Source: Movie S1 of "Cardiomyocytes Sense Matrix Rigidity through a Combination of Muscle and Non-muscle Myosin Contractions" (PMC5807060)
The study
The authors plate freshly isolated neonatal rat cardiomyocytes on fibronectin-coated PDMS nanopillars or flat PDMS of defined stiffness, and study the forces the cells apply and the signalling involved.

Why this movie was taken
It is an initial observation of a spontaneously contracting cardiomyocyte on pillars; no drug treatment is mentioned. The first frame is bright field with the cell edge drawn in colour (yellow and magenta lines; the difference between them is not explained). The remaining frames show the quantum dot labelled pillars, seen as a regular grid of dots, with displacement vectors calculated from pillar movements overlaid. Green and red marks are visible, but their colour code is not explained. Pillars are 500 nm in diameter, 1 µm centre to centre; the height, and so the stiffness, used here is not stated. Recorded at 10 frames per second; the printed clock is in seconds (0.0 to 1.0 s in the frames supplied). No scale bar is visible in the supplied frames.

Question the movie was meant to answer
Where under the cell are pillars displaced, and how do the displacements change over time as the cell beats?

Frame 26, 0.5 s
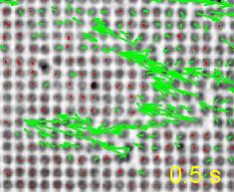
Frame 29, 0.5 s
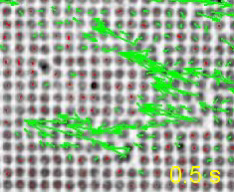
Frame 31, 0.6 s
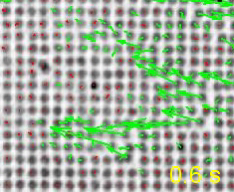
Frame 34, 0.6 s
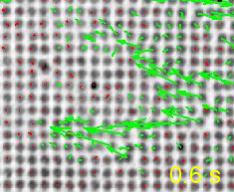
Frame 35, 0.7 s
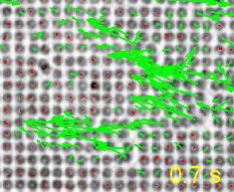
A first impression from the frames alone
The cell passes through different load patterns, so its two contractile regions are not in step. Seen: at 0.5 and 0.7 s the lower rows of the narrowing end and the lower flank are both heavily loaded. At 1.0 s the lower flank is still near its 0.7 s load, but the lower rows of the narrowing end are back near resting length while the upper rows stay displaced. At 0.6 s the narrowing end is almost at rest and the lower flank keeps about half its load. One global force rising and falling would only scale a single pattern. Inference: if these images belong to one beat (0.5, 0.7, 1.0, 0.6, rest), relaxation starts at the lower narrowing end and reaches the lower flank last. Myofibril bundles may then shut off calcium or detach cross-bridges at different times, so that late-relaxing bundles stretch early ones. That order is a guess. Separate beats with different activation patterns would also fit.

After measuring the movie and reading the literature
A few pillars relax out of proportion
In one beating heart cell, two contracted snapshots differ in more than strength: three of three measurable pillars in one row near the cell tip are largely or fully back at rest in one of them, against three of twenty pillars elsewhere, but the movie cannot show in what order this happened, whether it recurs, or why.

A beating heart cell could pull on all its attachments in proportion, or different parts could pull differently. The first reader saw the second in Movie S1. What would prove two regions out of step, true time order and recurrence over beats, cannot be tested: twelve clock times contain nine distinct images, with 0.6, 0.9 and 1.1 s identical and 1.2 s repeating 0.1 s.

I therefore tested only whether the images are scaled copies of one pattern, using the pillars and not the arrows, which are drawn about six times life size.

One part survives, in one cell and one pair of images. From 0.7 s to 1.0 s, displacement above rest falls to 0.63 on the upper flank, 0.70 in tip rows y=85-98 and 0.82 on the lower-left flank, but to 0.07 in row y=110. Ratios of 0.40 or lower occur in 3 of 3 measurable row-110 pillars and 3 of 20 elsewhere (counted after the fact). An edge pillar in the next row is about 6 px (500 nm) from rest at 0.7 s and under 1 px at 1.0 s, though its identity at 0.7 s is inferred. Resting scatter is mostly 0.1-0.3 px.

Several measurements narrow this. Three upper-flank pillars also drop strongly, one row-110 pillar keeps about 0.39, one flank pillar is larger at 1.0 s, and a pillar in row 122 stays loaded. Against 0.5 s, row 110 gives one pillar for and one against. Most pillars there are hidden by arrows.

Another part fails. At 0.6 s the narrowing end was said to be at rest while the flank kept half. Pillars give 0.40-0.55 of the 1.0 s displacement in every region. Background texture at 0.6 s is fitted by roughly equal parts of the 0.1 and 1.0 s images, with noise shared with 1.0 s. It is probably a blended frame; a focus change could contribute.

So two essentially independent contracted states differ in pattern. They may belong to one beat or two. Local contractile non-uniformity is the likeliest explanation, but the cause is untested. The proposed order, lower tip first and flank last, is not supported.

The paper compares systole with diastole and shows no regional phase. Uneven sarcomere motion within single cardiomyocytes, including neonatal rat cells, is established. What is left as new is only a single-pillar example in one cell. The other movies opened are hourly. The raw recording over several beats would decide.

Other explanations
1. Separate beats with different activation patterns. For: repeated images make the clock unreliable, and the 0.8 s image between G and I is rest-like. Against: nothing decisive. About 40%; it overlaps with the best explanation. 

2. Adhesion or actin slip at the lower tip. For: a jump of about 6 px (500 nm) at one edge pillar, crowded neighbours in G. Against: the pillars occupy the same rest positions in all of A-D and H. About 15%. 

3. Temporal blending or motion blur changing centroids. For: F is fitted as A+I and shares noise with I; A, B and C also have low residual noise; E shares noise with G and shows smeared row-122 pillars. Against, for G versus I: their noise is not positively correlated (-0.10 to -0.33). About 80% as explanation of F (a focus change could mimic part of the fit); under 10% for G against I. 

4. Overlay or matching error: long arrows, hidden pillars, wrong pillar matched as displacement nears a pitch. It explains part of the green-area pattern and could affect the row-122 pillar and single row-110 pillars. About 15% for the concentration at the tip.

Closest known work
Nearest opened: PMC11327019, a review: sarcomeres along a myofibril move asynchronously in living myocardium, and in rat neonatal cardiomyocytes local calcium is synchronous along myofibrils while individual sarcomere motion varies; it cites relaxation spreading from sarcomere to sarcomere in isolated myofibrils. Same: mechanical non-uniformity inside one cardiac cell, same cell type. Differs: sarcomere lengths along a myofibril, not traction at separate attachments. Left as new: only that the non-proportionality is visible at single-pillar level, in 1 cell and 1 image pair. 
PMC13574337 (opened in passages): human stem-cell cardiomyocytes on gels; stochastic tug-of-war between sarcomeres with beat-to-beat variability. Same: uneven contraction in one cell. Differs: species, serial sarcomeres, no pillar force pattern. 
PMC9013801 (not opened, abstract): sarcomere length variability within single cells. 
PMC11208611 and PMC3357596 (not opened): cardiomyocyte traction microscopy; the abstract openings show no regional phase lag.

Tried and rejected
A check returned nothing (a slow per-pillar fit) and was replaced by masked correlation in a check. Green area per region was rejected as a load measure because arrows are about 6 times life size, overlap and cross rows. Recovering true time order from drift and image similarity gave no unique order. Displacements of row-122 pillars near or beyond half a pitch were mis-assigned in E and G (positive values), so I used blob positions there. Fitting E as a mixture gave F+G or B+G, not a unique answer. My first wording, 'one corner against nearly everything else', was withdrawn because 3 of 20 pillars outside row 110 drop as much and one row-122 pillar stays loaded. Two searches for within-cell traction asynchrony returned nothing close.

